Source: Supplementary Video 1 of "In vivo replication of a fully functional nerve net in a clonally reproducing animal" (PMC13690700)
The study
The freshwater polyp Hydra vulgaris (strain AEP) reproduces asexually by growing buds that later detach. The authors stage the buds by shape (TP0 to TP6) and use behavioural tests, calcium imaging and cell ablation to ask when neuronal populations and behaviours appear in a bud.

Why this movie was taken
It belongs to the feeding-response tests. Reduced glutathione (GSH), a prey-related chemical cue, makes adult polyps open their mouths. Here a parent with its head left intact and carrying a TP3 bud (bulb-shaped, before tentacle rudiments become conspicuous) receives 10 µM GSH; the printed label reads "+GSH". A companion movie tests a bud whose parent's head was removed. The view appears to be ordinary light microscopy without a fluorescent marker; colours report no molecule. Single panel. The exact genotype, frame interval and scale are not given for this movie, and many frames are duplicates. Neither the bud nor the parent's head is labelled in the frames.

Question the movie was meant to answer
How, if at all, does the tip of a TP3 bud change shape during GSH exposure when the parent's head is present?

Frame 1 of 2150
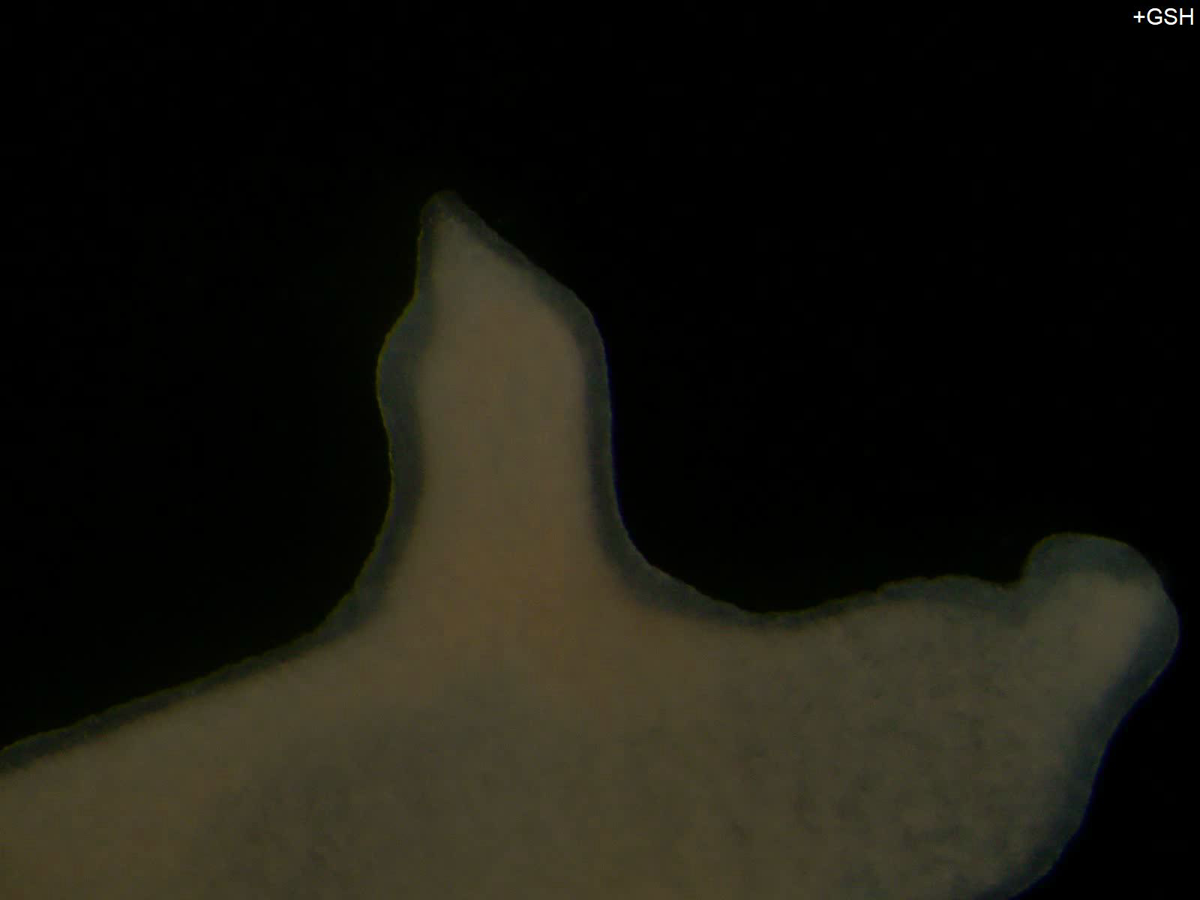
A budding Hydra is two epithelial tubes in continuity. Ectoderm and endoderm, separated by mesoglea, form the walls of both bud and parent, and the young bud shares the parent's gastric cavity. Epithelial cells of both layers also act as muscle: ectodermal fibres run along the body axis and endodermal fibres around it. In adult heads, GSH triggers a neuron-dependent feeding response, and radial ectodermal fibres pull the mouth open. A TP3 bud is still building its head and nerve net, so the test is whether its tip responds to GSH on its own or under the influence of the attached parent, whose head remains.

The upright outgrowth from the broad parental column is probably the bud. Its clearer rim, probably mostly ectoderm, and denser core, endoderm around the cavity, run without a break into the parent. The apex is drawn into an off-centre cone, with no obvious mouth opening or tentacles. The bulge on one flank could be local contraction or an early rudiment. The rounded knob beyond the mottled stretch of parent is most likely the parent's foot: Hydra buds arise from a zone next to the peduncle, which ends in the basal disc (PMC5080974), and the knob's thick clear cap fits that disc. The parent's head should then lie out of view, at the opposite end. GSH is already marked as present, so this pointed shape may be resting or already responding; only later frames can tell.

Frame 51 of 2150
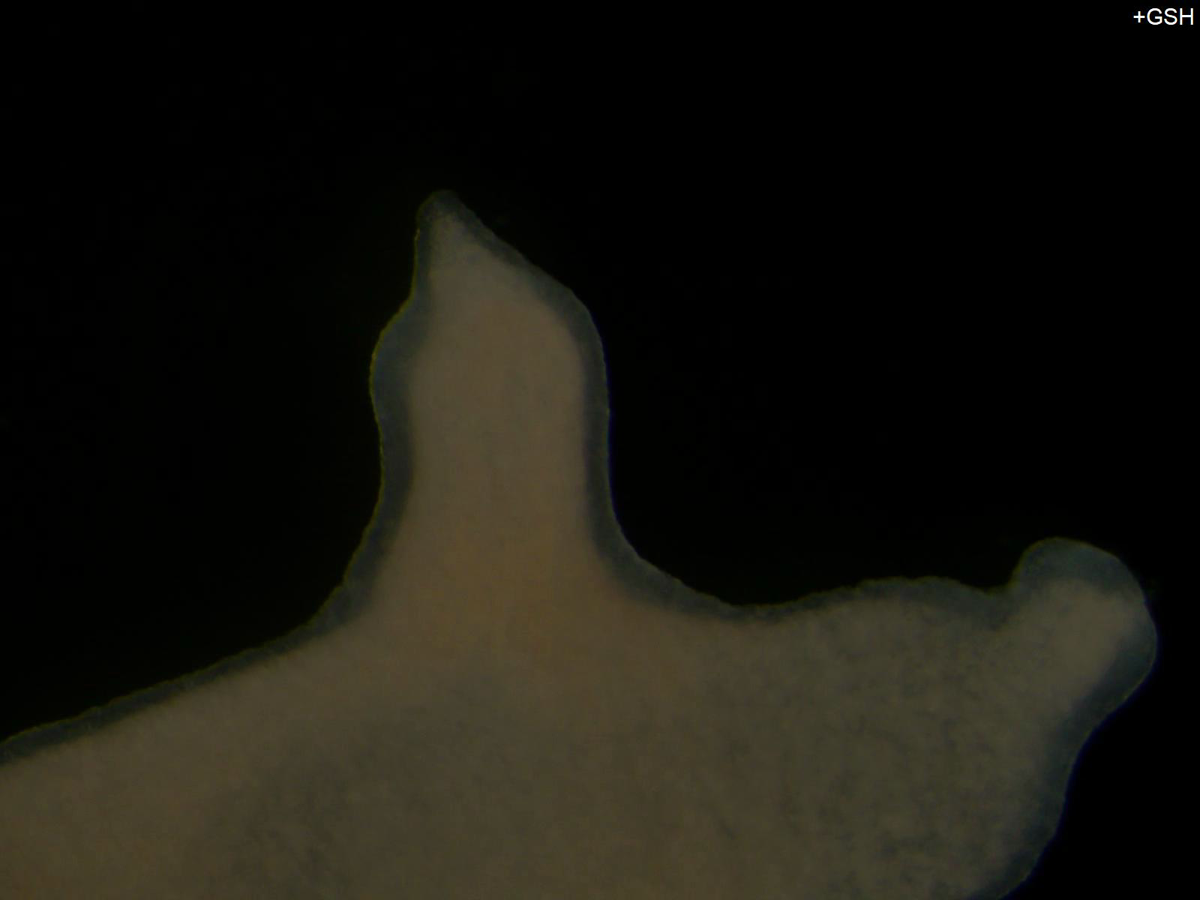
The bud tip shows no feeding-type movement in this interval. Its off-centre cone keeps its height, width and point, and no opening appears, so GSH has not yet produced visible radial contraction here. What moves is mainly the parent: the side bearing the knob, probably its foot, draws gradually toward the bud by about 2% of the distance between them. The steady, one-directional creep suggests slow shortening by epithelial muscle, probably ectodermal fibres, rather than an abrupt contraction burst. A slight turn of the animal could contribute.

The bud's bulging flank moves outward a little while the opposite wall barely shifts, so the bud widens very slightly. The same side spreads more at the bud base, where bud and parent meet. Because the two gastric cavities are continuous, fluid displaced by the shortening parent could be distending this side, but parental tissue pushed toward the base would look alike, and neither is seen directly.

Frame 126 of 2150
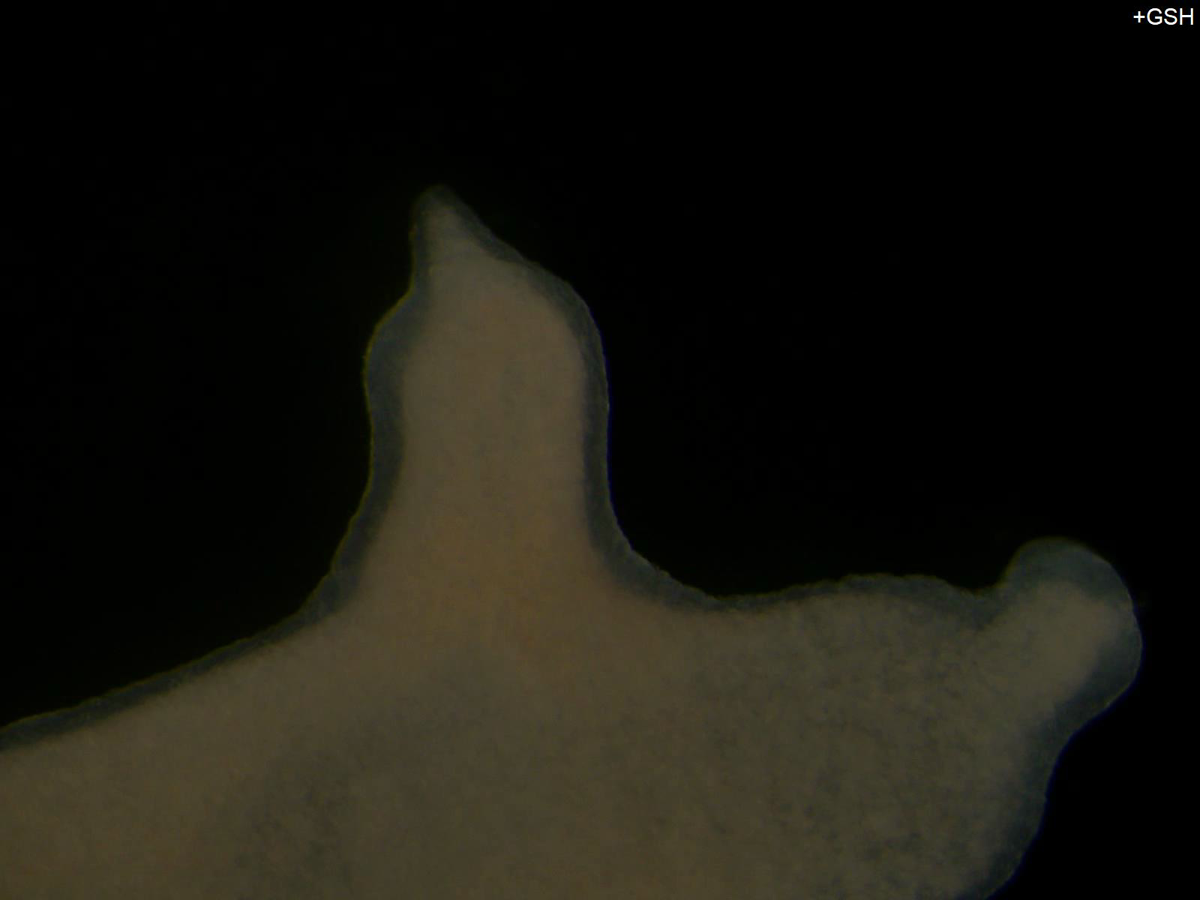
The parent column keeps shortening slowly. The knob side draws a little farther toward the bud, and the parental wall on both sides of the bud base now bulges outward slightly. Shortening together with widening is what a closed, fluid-filled tube should do when ectodermal longitudinal fibres contract, so this favours slow muscle tone over simple turning. The bud's base broadens on its bulging side, as if parental tissue is being pushed into it, while its tip rises less than the base, leaving the bud marginally shorter.

The apex looks more nipple-like, but the cone itself keeps its width. What changes is the tissue beneath it: the shoulder and column fill out by a few percent, so the dense core, probably endoderm, stops in a flatter shoulder and the sloping flank turns slightly concave. Passive filling below an unchanged tip explains this more simply than a squeeze by circumferential endodermal fibres at the tip, and a small tilt is also possible. No opening appears, and nothing resembles the radial pull of an adult mouth, so a link to GSH remains unproven.

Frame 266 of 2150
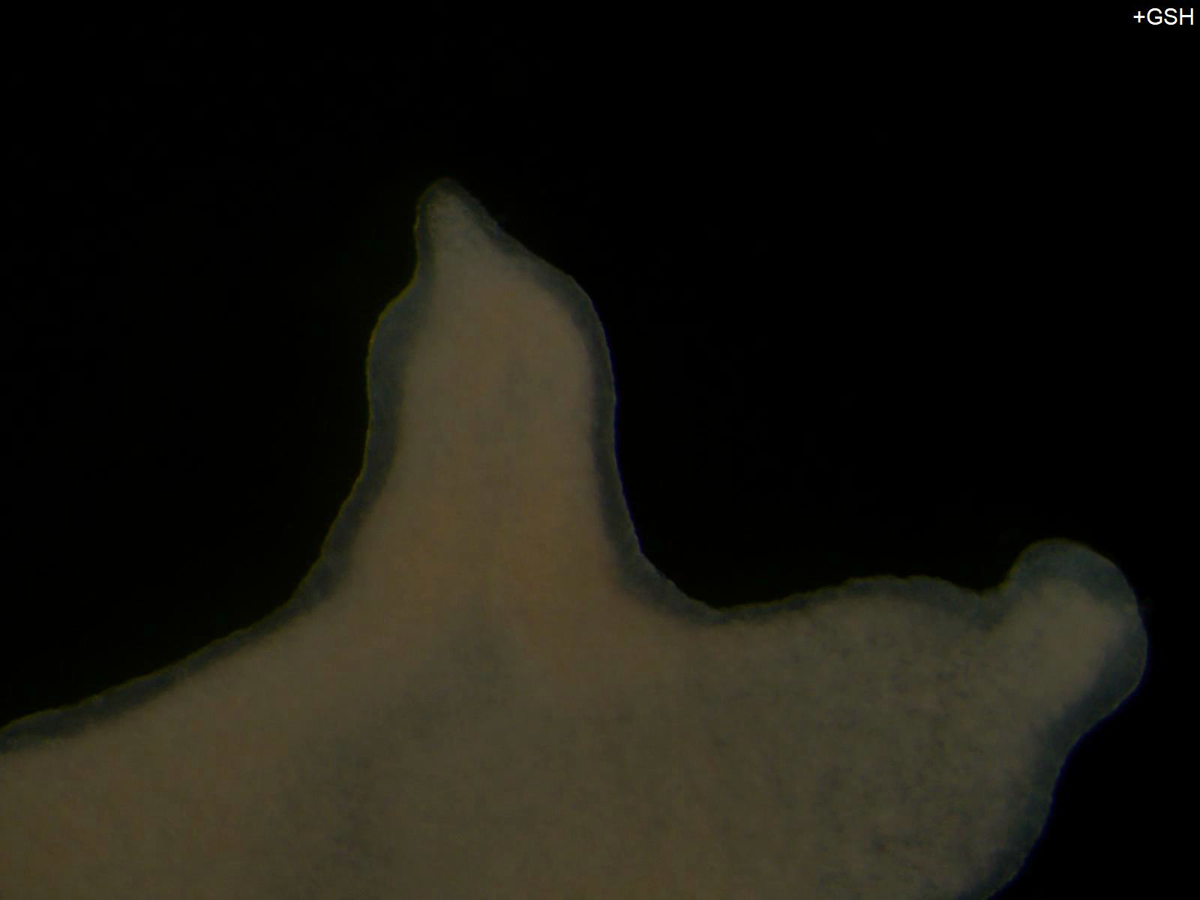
The parent's slow shortening has stopped: the knob no longer draws toward the bud and late in the interval edges slightly away. The bud has begun to lengthen instead, by about 5%, which takes it past its starting length: its tip rises while the parental wall beside the base on the knob side sinks. The bud base also spreads gradually on both sides into a smoother, wider cone. A base that widens as the bud lengthens fits gastric fluid entering from the parent, or relaxing epithelial muscle, better than contraction of the bud's ectodermal longitudinal fibres. Slow recruitment of parental tissue is possible, but the unknown time scale prevents a choice.

The flank bulge stands out less because the wall beneath it has moved outward, which weakens the case for an early rudiment. The apical cone stays closed and pointed, so nothing yet resembles a GSH-driven mouth response.

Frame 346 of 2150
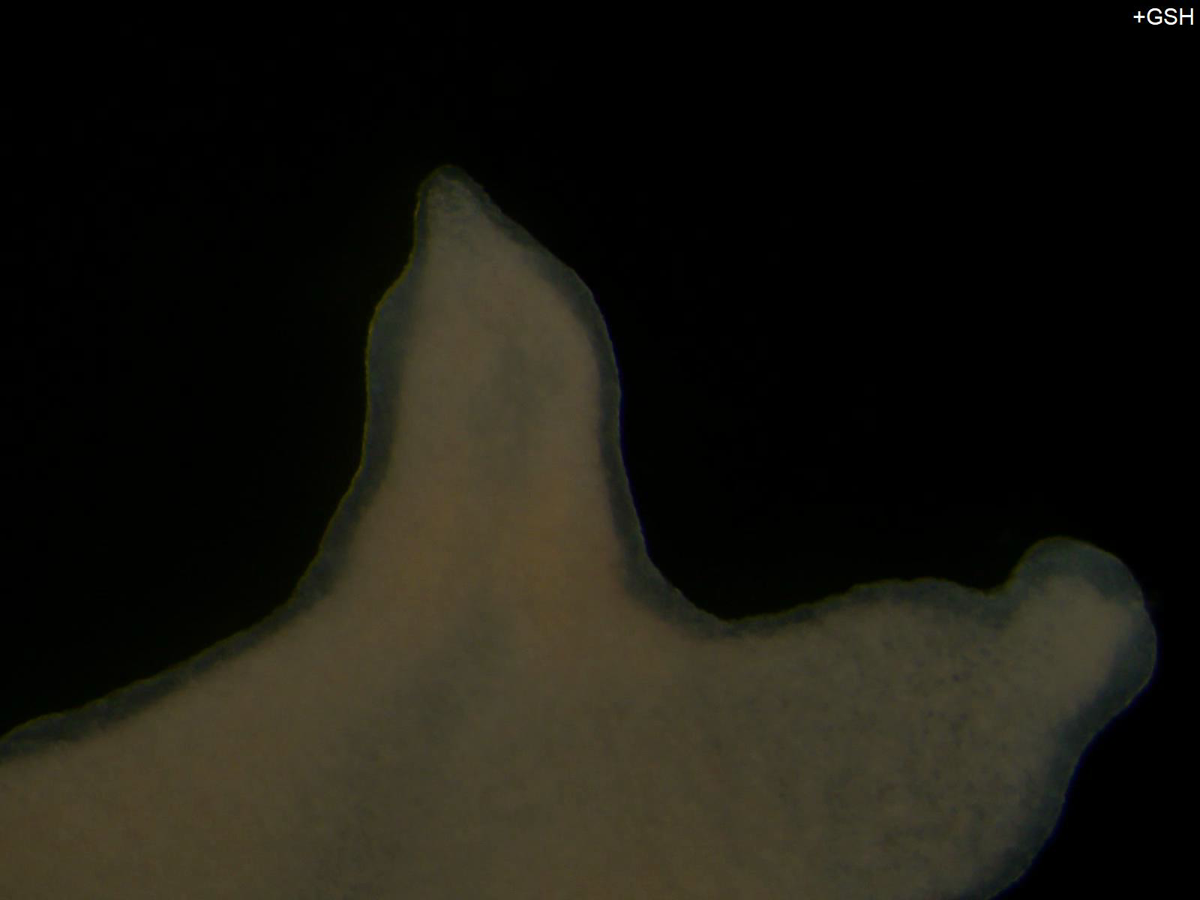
The bud keeps elongating slowly, and the parent seems to be relaxing from its earlier shortening. The bud tip rises while the junction with the parent on the knob side sinks, lengthening the bud by about 6%, and the knob edges away from the bud. The bud's walls do not narrow, and the mid-column widens a little. Squeezing by circumferential endodermal fibres alone should thin the bud, so gastric fluid entering as ectodermal longitudinal fibres relax is a better fit, although depth is not visible. A dark patch in the bud's core becomes gradually more distinct, perhaps because the cavity is widening there, but a change in focus or tilt could look similar.

The apex loses part of its nipple shape: the concave slope straightens and the shoulder of the core merges into a smoother taper. The earlier concavity was therefore reversible, as expected of changing fill, muscle tone or tilt rather than growth. At the very end of the interval faint mottling appears just beneath the summit, but the tip remains closed, with no GSH-type mouth response.

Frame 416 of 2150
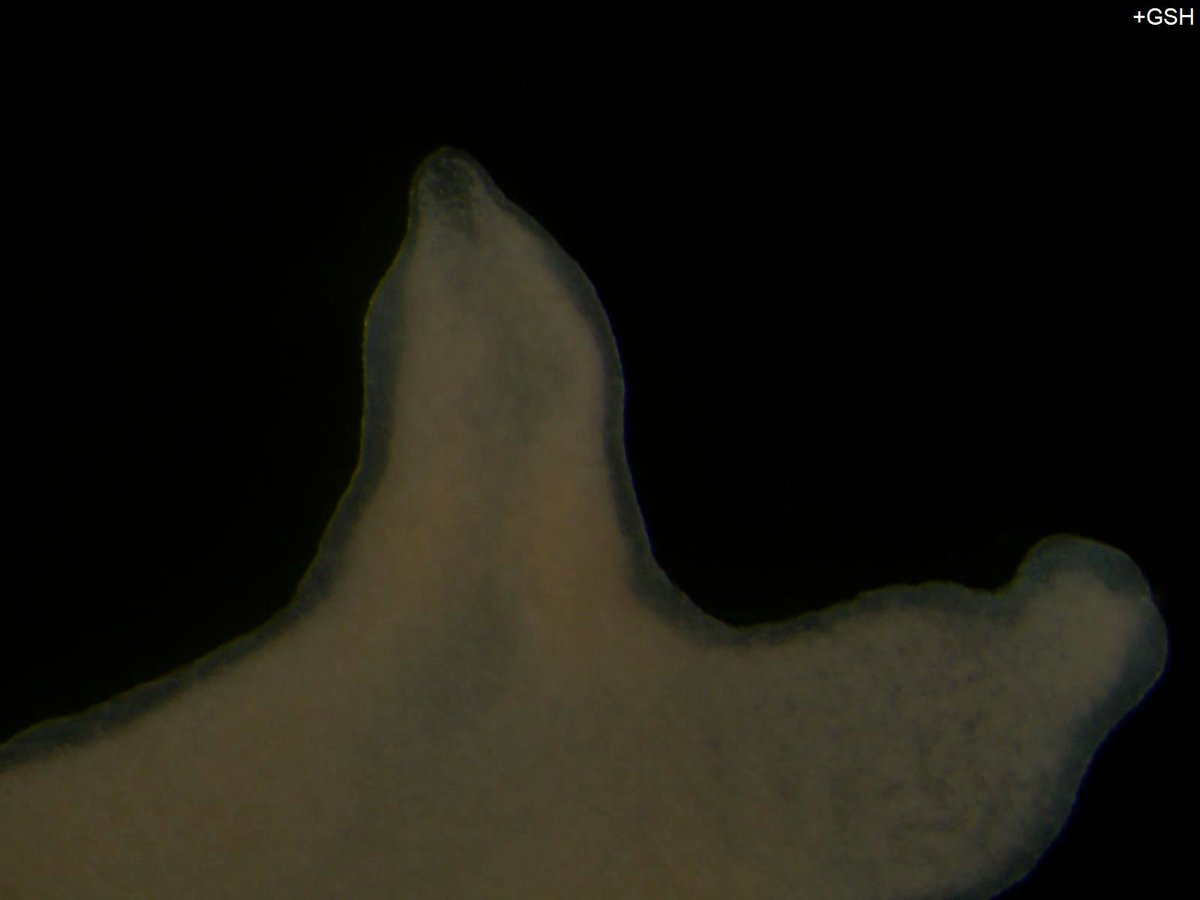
The bud's apex now changes in its own right. Inside the cone, the dense core gives way to a dark, mottled patch that starts faint near the summit and deepens and spreads steadily, while the cone becomes blunter and slightly broader. The tissue appears bright where it scatters light, so the patch probably marks less scattering material there: endoderm thinning, spreading apart or withdrawing from the tip, or fluid collecting beneath it. The outer rim remains continuous, so I see no open mouth. Radial ectodermal pull on a developing hypostome could produce this, making it the first plausible candidate for a GSH response, but internal pressure or a tilt of the tip could too.

The whole bud also keeps lengthening, by roughly another 5%, without narrowing, and the knob moves further away as the parent extends. That supports continued relaxation with fluid filling the bud, which could stretch the apex passively. Timing therefore cannot yet separate a local response to GSH from whole-body inflation.

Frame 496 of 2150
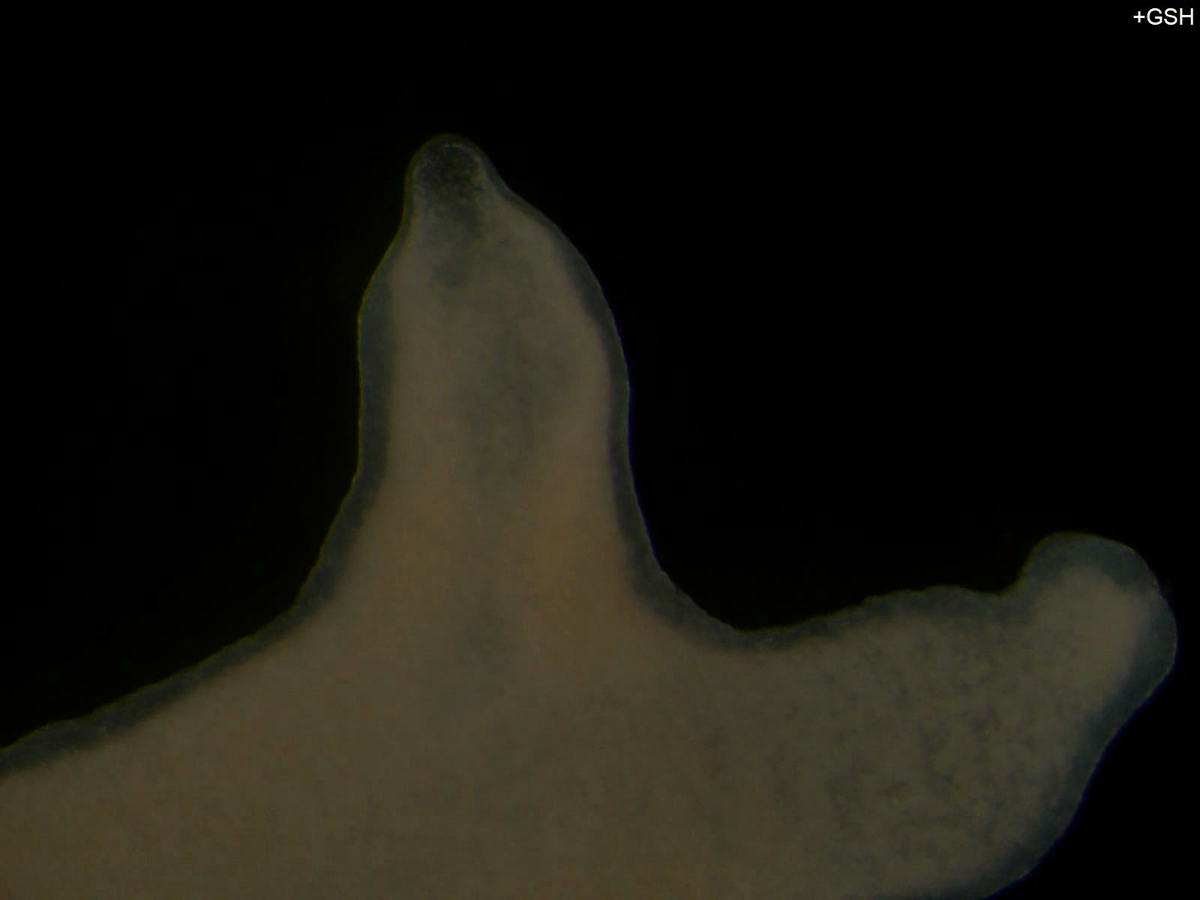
The bud's apex keeps thinning out inside as the whole animal slowly fills or relaxes. The dark patch now occupies nearly the full width of the cone and reaches past its shoulder into the upper bud, so less light-scattering endoderm lies in this region, or fluid has gathered beneath it. The cone itself swells into a rounder dome set off by a slight neck, with a thin but unbroken rim: no mouth has opened.

The bud lengthens by only about 3%, slower than before, while its mid-column widens slightly and the knob side extends a little farther. Growth in both dimensions supports inflation with muscle relaxation. Parental tissue near the knob also looks more mottled, as a stretched endoderm would, which favours a shared passive cause. Yet the darkening is strongest at the tip, so that tissue is either more compliant or being pulled locally by ectodermal fibres. A GSH response remains possible but unproven. The gradual, sustained course makes a brief contraction unlikely.

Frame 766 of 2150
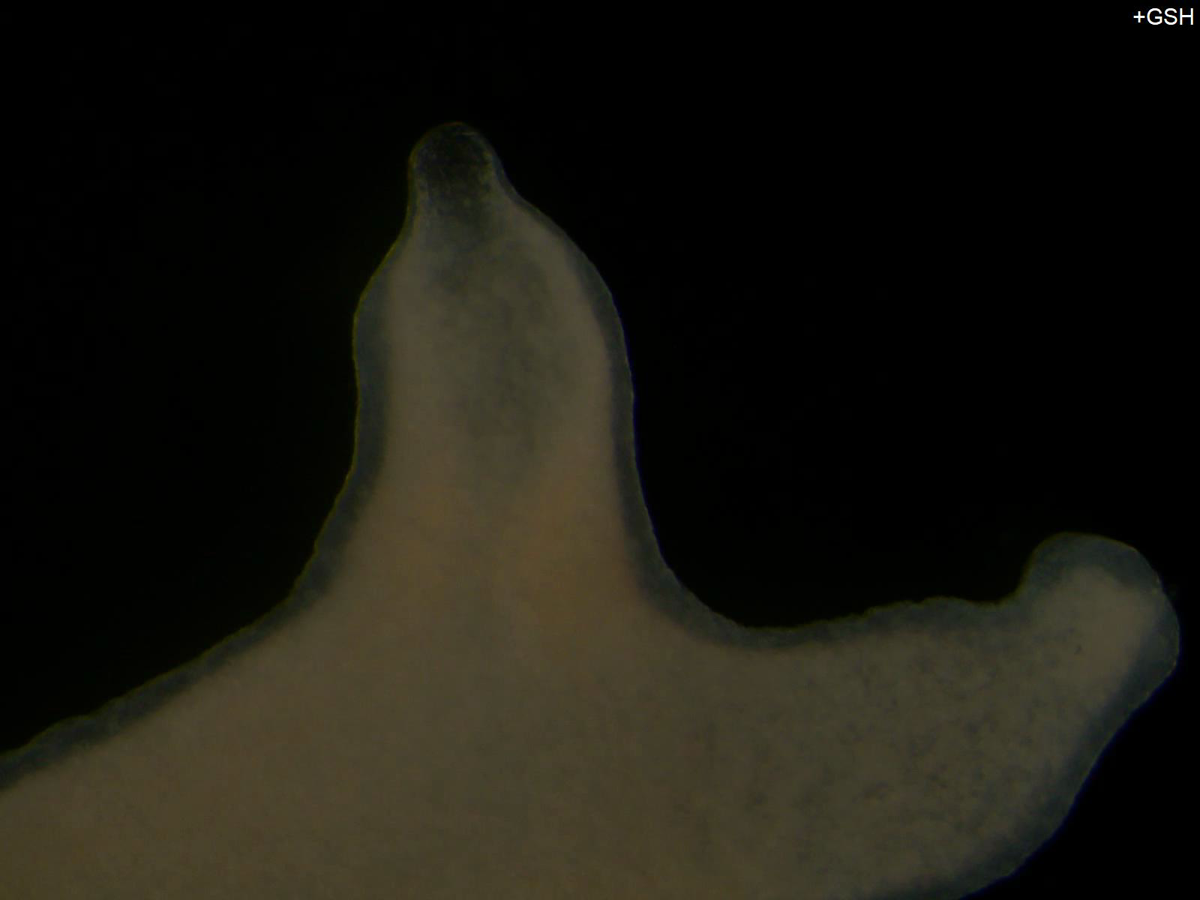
The apex now behaves more independently of the rest of the animal. It stands out as a clear-walled, rounded nipple because a neck forms beneath it on both sides: tissue there narrows by 10 to 15% while the summit keeps its width. A soft tip merely bulging under pressure should widen instead, so tone in circumferential endodermal fibres at the neck is the better fit, although a tilt could contribute. The interior darkens more evenly, so light-scattering endoderm has thinned or withdrawn further from the tip. The clear rim over the summit also becomes thinner and dimmer, as if the apical ectoderm were being stretched, yet it stays unbroken and the mouth is still closed.

The bud lengthens by only about 2%, early in the interval, then slips back slightly while its mid-column widens about 3%. Mottling spreads through the upper bud, as expected if fluid is stretching the endoderm there. The knob side of the parent barely moves, and its coarse mottling softens, which weakens my earlier suggestion of one shared passive cause. A local response to GSH becomes more plausible, but no pre-GSH baseline is shown.

